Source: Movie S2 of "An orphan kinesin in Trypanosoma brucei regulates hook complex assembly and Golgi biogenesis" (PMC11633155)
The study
The authors characterise KIN-G, an orphan kinesin of T. brucei, in insect-form (procyclic) cells. They also purify the protein from bacteria to test whether it has motor activity in vitro.

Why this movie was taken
It is one of four movies of in vitro microtubule gliding assays. There are no cells in it. Histidine-tagged wild-type KIN-G was attached to the cover glass of a flow chamber, then microtubules polymerised from porcine brain tubulin and stabilised with Taxol were added in buffer containing 1 mM ATP. The microtubules carry rhodamine-labelled tubulin and are the bright objects, shown here in greyscale on black; KIN-G itself is not labelled. In this movie the microtubule ends are not marked for polarity. Companion movies use polarity-marked microtubules, a non-hydrolysable ATP analogue (AMP-PNP), or a KIN-G point mutant (G266A). Single panel, confocal microscope. The methods give one image every 5 s; no clock or scale bar is visible in the frames seen.

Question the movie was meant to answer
What do microtubules do, if anything, on a surface coated with wild-type KIN-G when ATP is present?

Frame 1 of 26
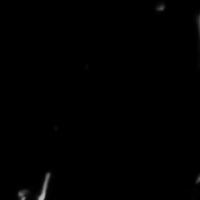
This is a motor reduced to its essentials: KIN-G molecules held on glass by nonspecific or tag-mediated attachment, Taxol-stabilised brain microtubules above them, and 1 mM ATP as fuel. In other kinesins, the motor domain binds the microtubule lattice, and cycles of ATP binding, hydrolysis and product release drive its stepping toward one end. With the motor fixed, the same force pushes the filament instead, so a plus-end-directed kinesin makes a microtubule glide with its minus end leading. Whether the orphan KIN-G can do this is the question. Because Taxol suppresses growth and shrinkage, a filament that changes position along its own axis should be transported rather than treadmilling, but without polarity marks the movie cannot say toward which end the motor walks.

At the start, only a few rhodamine-labelled microtubules lie in the focal plane. One straight filament extends into the field with a free end, others are cut off by the field's borders, and a short piece lies apart; the thickest may be bundles. The faint specks are probably tubulin fragments or aggregates. The filaments' sharpness suggests they are held near the surface, presumably by unseen KIN-G, but one frame cannot distinguish active gliding from passive, rigor-like binding. The open central surface leaves room to follow any filament that advances.

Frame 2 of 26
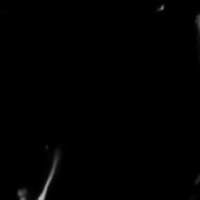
The free microtubule has probably begun to glide, pushed lengthwise by surface-bound KIN-G using ATP. Its tip has advanced by roughly an eighth of the field, while the shaft behind it still enters at nearly the same place, as expected if more of the filament is being fed along its own track. The short piece and the other filaments have barely shifted, so stage drift or bulk flow is unlikely. Their immobility could reflect sparse or inactive motors, or nonspecific sticking to the glass.

The leading segment now curves slightly and is dimmer and broader than the shaft, probably because it is swinging above the focal plane ahead of the last motor holding it. In other kinesin gliding assays, such a free tip bends thermally until another motor captures it. A previously out-of-focus end settling into view could mimic some of this advance, so continued axial progress is needed to confirm transport.

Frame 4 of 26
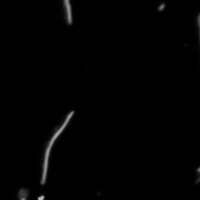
KIN-G is now clearly transporting microtubules. The free filament has advanced by roughly a tenth of the field per frame, and its rear end has come into view, moving forward with the front. With both ends travelling together, neither continued growth nor a tip settling into focus explains the advance. A second microtubule enters from the opposite border at a similar pace, heading toward the first. Opposite motions rule out drift or flow as the main cause and fit surface motors, which push each filament according to its own polarity.

The leading segment swung sideways, then sharpened, probably as further motors captured it near the glass. By the latest frame, the shaft passes through the point its tip had occupied, so the bend is largely a track set by the tip. The bright lump left behind is probably a stuck aggregate that made the shaft's base look thicker earlier. The short piece stays put, so attachment alone does not ensure gliding.

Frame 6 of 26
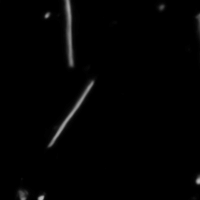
KIN-G keeps both microtubules gliding, and the first one now shows how firmly the surface motors guide it. Its front and rear each advance by just under a tenth of the field per frame while its length stays essentially the same, so the Taxol-stabilised polymer is being carried, not remodelled. The bend seen earlier stays at the same place on the glass as the shaft slides through it. The filament is straight now because its rear has just reached that point. This suggests that motors spaced along the shaft hold it to the path its tip laid down.

The second microtubule keeps entering at a similar, steady pace, slightly faster than the first. Its broader outline could mean a bundle or a filament lying slightly out of focus. Such even motion probably reflects several motors sharing each filament, so one motor's release rarely stalls it. A small fragment has appeared beside the second microtubule, probably settling from solution, while the original short piece remains in place.

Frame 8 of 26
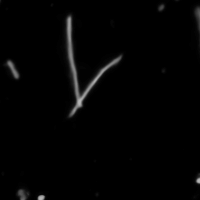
KIN-G now carries the two microtubules across each other's paths without stalling either. The first filament still advances by just under a tenth of the field per frame, with its length unchanged. The second moves slightly faster, and its rear end has now come into view, so it too is a finished polymer under transport. Its tip has just passed the first filament's shaft. With both filaments keeping nearly their earlier pace, the crossing offers little resistance so far; probably one end rode over the other between motor contacts.

The first filament's front segment has turned aside close to where its tip lay a frame earlier, probably because the unsupported tip swung before new motors caught it.

The small fragment had not settled as I suggested: it, or a similar piece, appears in scattered places and orientations. Such sideways, rotating displacement suggests diffusion with little or no motor attachment, unlike the sustained lengthwise gliding.

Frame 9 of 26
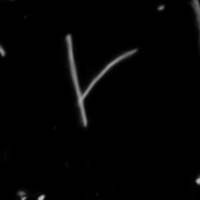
KIN-G carries both filaments through the crossing at close to their earlier pace, so contact between the two microtubules does not noticeably slow the surface motors. The second filament's front and rear each move forward by about a tenth of the field, and its tip keeps nearly the same heading beyond the crossing. The first filament has almost cleared it, its rear now largely hidden beneath or above the other shaft. Allowing for that overlap, neither has changed length.

The first filament's leading part curves further aside, yet its shaft passes through the point where its tip lay a frame ago. The path is still being set at the front, probably by where new motors catch the bending tip, and then held by motors along the shaft.

A blurred filament lying along the border, nearly still since the start, has also begun to shift: its free end slides out of view while more of its shaft swings in. It may be a parked microtubule that motors have started to move.

The small loose fragment, if it is the same one, has shifted nearly along its own axis and somewhat farther than the long filaments. That could be brief transport, but given its earlier scattered positions, one step cannot exclude diffusion.

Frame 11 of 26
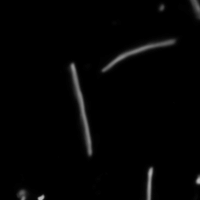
KIN-G now drives a third microtubule, which enters opposite to the second and advances by about a tenth of the field per frame, so several filaments share a similar pace. The first filament keeps that pace as it pulls clear of the second.

The second, however, slows to little more than a third of its pace just as the first's rear leaves it, then recovers fully in the next frame. My claim that the crossing costs neither filament speed was therefore too strong. Because the first did not slow, a timing or fuel problem is unlikely; brief drag at the crossing, or a few poorly stepping motors under the second, could explain it.

The blurred filament at the border keeps sliding out lengthwise, with less of it in view each frame. After staying nearly still at first, it has probably switched from parked to gliding, so a stationary microtubule here need not be on dead motors.

The first filament's tip briefly bends and blurs into a forked shape, then straightens, and the shaft runs slightly beside that tip position. The tip was probably still swinging, uncaptured by motors. A short piece turns in place without travelling, as if held at one point, while the loose fragment leaves view.

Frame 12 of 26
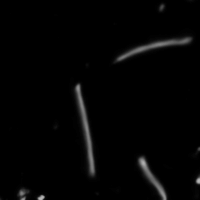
KIN-G keeps gliding the first two microtubules, but the third reveals how few motors may hold a filament. Instead of following its tip's path, the third swings its trailing shaft sideways while its tip turns the other way, so its old and new positions cross just behind the tip. In gliding assays with other kinesins, sparse motors let a filament swivel around a single attachment. Something similar is probably happening here, with one or a few KIN-G molecules near the front. The tip now reaches farther past the crossing point, so the filament may still be fed forward as it turns, though a replacement filament between images cannot be excluded.

By contrast, the second advances about a tenth of the field and the first slightly less, both through their former tip positions at nearly constant length, so they remain better guided. The blurred border filament has now slid out of view altogether, completing its exit. My earlier picture of shafts held to their tracks therefore does not apply to every filament; local motor density probably varies.

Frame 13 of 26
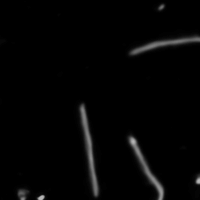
KIN-G now drives all three long microtubules at similar speeds, and the third is better guided than a frame ago. Its tip advances by about a tenth of the field while the shaft behind passes through the former tip position, so additional motors have probably caught the front. The same brighter leading end persists, making the filament replacement I considered less likely, although that brightness does not reveal polarity.

Farther back, the third filament's shaft turns sharply and has shifted sideways from its earlier path. That rear stretch is probably still loosely held, swinging or buckling between widely spaced motors while the front moves on.

The second filament's two ends advance together by about a tenth of the field, so its recovery from the slowdown is sustained. The first's rear moves slightly less as its front leaves the field. The short piece again turns without travelling, consistent with one tether that does not produce net transport.

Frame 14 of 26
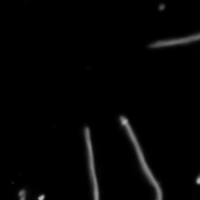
KIN-G keeps all three long microtubules gliding, and the third now looks better anchored than I suggested. Its tip advances by about a tenth of the field while the sharp bend behind stays at almost the same place on the glass and only softens. The shaft is therefore being fed through that bend, probably by motors on both sides, rather than swinging freely there. Its front is held less exactly, since the shaft runs slightly beside the former tip position.

The brighter spot near this tip travels forward with it, keeping close to the end. If the spot is an attached fragment or a brighter patch of lattice, it shows the polymer itself moving, useful because this filament's rear has not been seen.

The second filament's rear moves just over a tenth of the field the opposite way, and the first's slightly less. The short piece becomes rounder without travelling, probably pivoting or tilting on a tether.

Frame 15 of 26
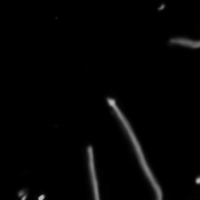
KIN-G still drives all three long microtubules, but the first is losing its grip at the rear. Instead of sliding out along its earlier path, the first filament's trailing stretch has swung sideways into a shallow curve and become broader and blurrier, although its end moves on by just over a tenth of the field. Probably the last motors near that end have let go, leaving the tail to bend or lift from the surface while motors farther forward pull the polymer along. Part of the end's apparent advance may therefore be swing rather than transport.

The third filament shows the opposite: it advances by a similar distance, and its shaft now runs through the former tip position, so its front is better held than a frame ago. Its sharp bend stays fixed on the glass, and the bright spot still travels with the tip. The second filament's rear moves slightly less, along its old track. The short piece has lengthened again without travelling, which supports pivoting or tilting on a tether.

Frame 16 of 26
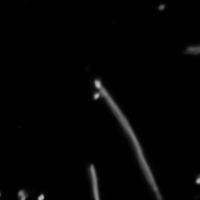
KIN-G keeps driving the third microtubule, whose tip advances by just over a tenth of the field while its shaft passes close to the former tip position. The sharp bend farther back, fixed on the glass until now, has opened out and the shaft there has shifted sideways. The shaft also dims where it meets the border, so its rear end has probably almost arrived. With little polymer left behind the bend, motors there could no longer hold the stiff filament curved, much as the first filament straightened when its rear reached its own bend. A single motor letting go could look similar.

This filament may be two microtubules side by side: a fainter strand flanks it, ending behind the bright tip, and seems to move forward with it. Sideways wobble during the scan could also double the outline. A bright fragment now lies beside the front; it could have come from solution or split from the tip spot, which still travels with the end.

The first filament's tail remains blurred and off its earlier track as it leaves, consistent with loose anchoring. The second's rear slides along its old path by just under a tenth of the field.

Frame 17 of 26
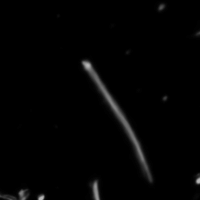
KIN-G has now carried the third microtubule far enough into view to expose its rear end, confirming a finite polymer under transport rather than one lengthening at its tip. The tip advances by just over a tenth of the field, and the shaft slides through its former position. The gentle curve left after the sharp bend opened stays in place on the glass, so motors probably guide the filament again along most of its length. The broad, fainter flank persists, still compatible with two microtubules side by side or wobble during the scan.

The bright fragment beside the front is gone while the tip spot remains, so the fragment was probably only loosely associated, although it may have joined the now broader spot.

The second filament's rear moves about a twelfth of the field along its track. The first's tail has almost gone: only a faint trace remains at the border, back near the filament's original exit track rather than farther off it. If that trace is the tail, it swung out and then back, which still fits weak anchoring there. A faint, curved filament enters beside the stuck lumps near the other border, while the separate short piece stays put.

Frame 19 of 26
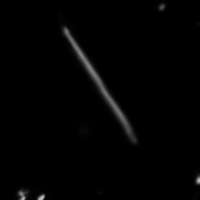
KIN-G carries the third microtubule on alone as a whole polymer: its front and rear each advance by about a tenth of the field per frame, while its length stays nearly constant. The shaft slides through both former tip positions, so motors probably hold it closely to its track. The gentle curve flattens as the rear passes through it, much as the first filament straightened earlier. The rearmost stretch is blurrier and slightly hooked, perhaps because it extends behind the last motor holding it.

The bright spot rides at the tip for one more frame, then largely disappears, while the filament keeps its pace. A faint streak now continues ahead of the sharp end, and the front has gained slightly less than the rear. This fits a free tip lifted out of focus better than loss of the spot, although an attached fragment could have dropped off.

The second filament has left the field, as its earlier pace predicts. The faint curved filament is gone within one frame, so it was probably only loosely attached, if at all. The short piece still goes nowhere.

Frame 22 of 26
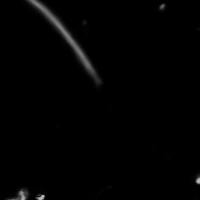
KIN-G keeps gliding the third microtubule along its axis until its front leaves the field. While both ends are visible, they advance together by just over a tenth of the field. The rear then holds that pace or slightly exceeds it, so nothing suggests that the motors are tiring or ATP is running short.

The front turns aside into a new curve, and the following shaft threads through a former tip position, though slightly beside the tip position at the start of the interval. Probably the unsupported tip was bent when a new motor caught it, and motors behind then kept that path.

The bright spot reappears at the tip before it exits, which supports the view that it had only lifted out of focus with the free tip. The rearmost stretch stays dim and slightly hooked, consistent with a tail trailing beyond its last motor. The short piece still changes outline in place, so it remains stuck or tethered without transport.

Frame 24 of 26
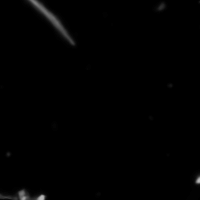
KIN-G carries the third microtubule most of the way out of the field, with no sign of slowing. Its rear advances by about a ninth of the field, then about an eighth, slightly faster than before, so motor activity and ATP supply still appear adequate. The shaft leaves the field at nearly the same point each time while the rear slides along the curve, as expected if surface motors still hold the bend laid down by the front.

The rear stretch becomes sharper and straighter, so it is probably held closer to the glass, and my picture of a tail trailing free beyond its last motor now looks less secure. It narrows abruptly from a broader shaft, then tapers more gradually. Near its end it carries only about half the shaft's summed rhodamine signal, as it has in every frame since that end appeared. A step that travels with the polymer fits two microtubules side by side with one ending sooner better than scan wobble, though sparser labelling or a tilted tail could contribute.

The short piece blurs and changes outline in place, while faint specks appear in unrelated places, consistent with tethering and free diffusion respectively, without transport.

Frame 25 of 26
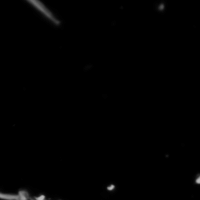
KIN-G has carried all but the tail of the third microtubule out of the field. Its rear moves slightly more than an eighth of the field this time, so the modest gain in pace continues and gives no hint of motor fatigue or ATP shortage. A lower load could explain the gain, such as fewer poorly stepping motors holding the filament back, but the movie cannot test this. The rear lies almost on the shaft's former path and the shaft still leaves at the same point. The remaining stretch looks straighter because the rear has just reached the bend, as expected for sliding along a motor-held track.

A compact bright fragment has appeared well away from that track, probably settling from solution. A strand running in from the border to the stuck lumps is now brighter and broader, and a faint trace appears just beyond them. It may have settled into focus, been joined by another microtubule or begun to move past the lumps; with no end clearly followed, gliding is not yet shown. The lumps and the short piece stay put.

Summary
KIN-G fixed to the glass pushes Taxol-stabilised microtubules lengthwise in 1 mM ATP. In other kinesins, cycles of ATP hydrolysis generate such force. Times assume one frame every 5 s.

The first microtubule advanced from 0–5 s, and by 15 s its rear end was in view and moving too. A second entered from the opposite border, and the two crossed at about 35–40 s. The second briefly slowed as the first pulled clear at about 40–45 s, then recovered. A blurred filament at the border, nearly still for the first 30 s, slid out of view by 55 s. By 50 s a third was entering. It swivelled at about 55 s, regained a guided path by 60 s and showed its rear at 80 s. The second had left by 85 s, the third's front by 105 s, and only its tail remained at 120 s. At 125 s a further filament beside the stuck lumps showed its rear end inside the border, probably gliding past them.

Each long filament usually advanced by about a tenth of the field per frame, at nearly constant length when measurable. Shafts mostly followed their tips' paths, probably held by several motors. A few short pieces stayed put.

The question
On wild-type KIN-G with ATP, long microtubules glide steadily along their own axes. The movie answers this clearly. Frames 4–8 show both ends of the first advancing together, frames 8–13 show the second moving the opposite way, and frames 17–19 show the third as a whole. Nearly constant length argues against growth, while different directions and stationary lumps argue against drift or flow.

The mechanism needs the companion movies. With AMP-PNP, or with G266A and ATP, the two long microtubules in each stay on the surface without travelling, so gliding needs hydrolysable ATP and a working KIN-G motor. In the polarity-marked movie the minus-end seed leads on both filaments, as expected for a plus-end-directed motor, the direction also reported in later work on KIN-G (PMC13544905). Without a scale bar, absolute speed cannot be read, and only three filaments here could be followed fully.

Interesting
1. Motors seem unevenly spaced. Most shafts slide through bends fixed on the glass (frames 4–6, 13–15), but the third swivels at frame 12, the first's tail swings at frames 15–17, and a border filament stays nearly still before gliding away (frames 8–12). Probably few KIN-G molecules hold some stretches. Moderate confidence; vary surface density, and test single labelled molecules for processivity.

2. The third filament may be two microtubules travelling together. It has a fainter flank (frames 16–17), and its rear stretch carries about half the shaft's summed signal in frames 17–25, with an abrupt step in width at frame 23. A step that travels with the polymer is hard to explain by scan wobble, but sparser labelling or a tail tilted out of focus could produce it, and the whole shaft is no brighter than the other filaments. If it is a pair, shared travel suggests parallel polarity, and KIN-G might bundle microtubules. Low to moderate confidence for a pair, low for bundling by KIN-G; test with two-colour microtubules, electron microscopy and a bundling assay.

3. Pace is not quite constant. The second slows to little more than a third of its pace between frames 9 and 10 and eases by about a fifth as it leaves (frames 14–17), while the third speeds up by roughly a tenth near the end. Opposite trends argue against a shared fuel shortage; crossing drag or a changing number of poorly stepping motors could explain them. Low confidence from single events; track many filaments with faster imaging, comparing crossings, lengths and motor densities.

